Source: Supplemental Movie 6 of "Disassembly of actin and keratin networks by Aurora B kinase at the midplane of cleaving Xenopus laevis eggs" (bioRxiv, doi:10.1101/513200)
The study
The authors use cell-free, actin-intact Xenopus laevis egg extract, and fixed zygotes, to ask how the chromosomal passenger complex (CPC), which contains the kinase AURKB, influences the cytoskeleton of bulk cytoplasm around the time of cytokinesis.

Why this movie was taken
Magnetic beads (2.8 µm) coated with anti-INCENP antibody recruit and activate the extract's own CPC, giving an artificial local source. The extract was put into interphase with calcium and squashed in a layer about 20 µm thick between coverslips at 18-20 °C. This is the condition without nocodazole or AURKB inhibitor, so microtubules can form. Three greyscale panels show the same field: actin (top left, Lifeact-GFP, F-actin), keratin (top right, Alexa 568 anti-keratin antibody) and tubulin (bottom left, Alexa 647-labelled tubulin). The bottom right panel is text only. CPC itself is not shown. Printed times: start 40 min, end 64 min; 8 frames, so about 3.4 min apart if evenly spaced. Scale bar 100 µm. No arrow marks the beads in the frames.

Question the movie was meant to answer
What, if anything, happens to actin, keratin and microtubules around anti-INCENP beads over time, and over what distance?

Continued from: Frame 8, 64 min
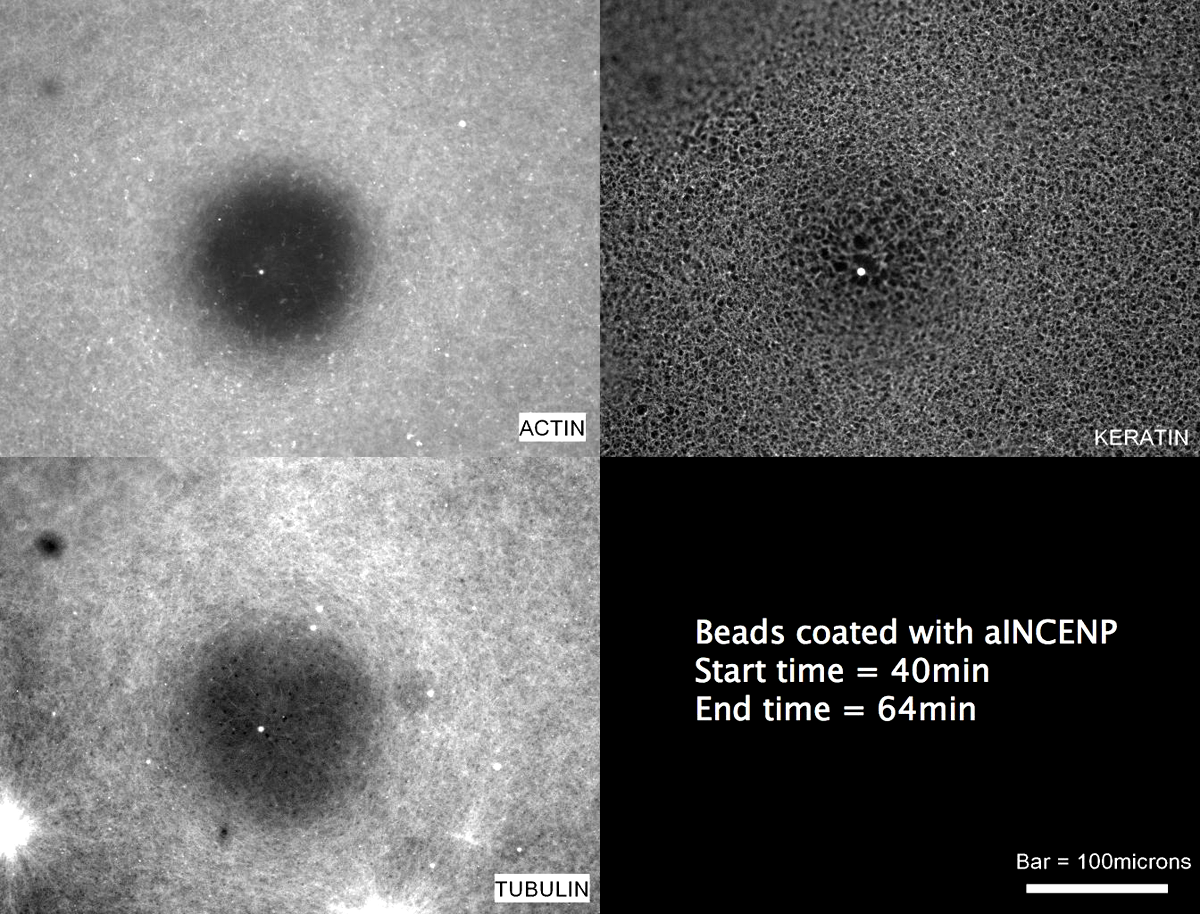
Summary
Undiluted interphase egg cytoplasm contains three interpenetrating networks: F-actin, keratin and microtubules. A bead that gathers CPC is intended to activate AURKB locally, so changes around it report what the kinase may do to each. At 40 min keratin is already coarse to about 40 µm, while actin is only faintly thinned and microtubules look nearly normal. By 47 min actin loss is obvious and microtubules are thinning. The actin clearing then spreads and deepens together, reaching about 42 µm in radius at 54 min, 50 µm at 57 min and 60-65 µm at 64 min. The microtubule zone runs ahead, to 60-65 µm at 57 min, then widens more slowly and darkens, leaving sparse survivors. Keratin strands persist, but the mesh coarsens steadily and retracts outward by about 5 µm. Most likely AURKB promotes net disassembly of actin and microtubules: no dense rim collects displaced polymer, and the retraction is far smaller than the 60 µm clearing. CPC zones between asters are known to disassemble both and soften the cytoplasm (PMC7759381). Farther away the networks persist and marginal asters grow, so the loss is local.

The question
All three networks become depleted around the bead, to different degrees. F-actin clears almost completely to about 60-65 µm by 64 min and is still spreading. Microtubules thin strongly but incompletely to about 65-70 µm. Keratin becomes sparse and coarse, with a diffuse, uneven edge that moves from about 30-40 µm at 40 min to about 60 µm at 64 min, but stays continuous. The 40, 47, 54 and 64 min frames show this progression clearly. The movie answers clearly what happens and how far by 64 min, but only partly answers why or where it stops. It shows one bead, starts after keratin has changed, and includes neither CPC signal nor an inhibitor or control bead. Stretching of the mesh accounts for much of the keratin thinning after 40 min, so disassembly is least certain for keratin. In the paper's inhibitor movie, keratin still clears around microtubule-organizing beads with AURKB blocked, so a keratin-poor halo alone does not prove kinase action.

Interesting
1. The actin front slows from nearly 3 µm per minute at about 50 min to about 1.5 µm per minute at 64 min, and its edge broadens. A self-sustaining Aurora B wave would be expected to keep constant speed (PMC4798973), so diffusion from the bead fits at least as well, although a weakening relay is possible. Confidence is good for the slowing, low for the mechanism. An AURKB activity reporter, longer tracking and graded inhibitor doses would help.

2. Microtubule loss leads actin by several microns throughout the spread, and from 54 min fibres bordering the zone run around it, while from 57 min survivors inside lean toward radial. Actin and microtubules may have different thresholds for the same signal, and radial squeezing of the gel outside might align the border fibres. Confidence is good for the lead, moderate for the alignment, low for its cause. Nocodazole would test whether actin loss needs microtubules; growing-end tracking would show how the alignment arises.

3. Keratin landmarks move outward on all sides, most at 45-90 µm and fading farther away, as if a tensed gel recoils from a softened hole. In cycling extract, myosin-II contracts the gel away from an AURKB-fluidized midplane (PMC13640693). Confidence is good for the retraction, low for myosin as its cause here. Separately, by 64 min the clearing is centred roughly 13 µm from the bead, which itself moved about 8 µm, largely along with a drift of the surrounding gel; uneven spread may explain the rest. Blocking myosin and tracking inert particles would help.

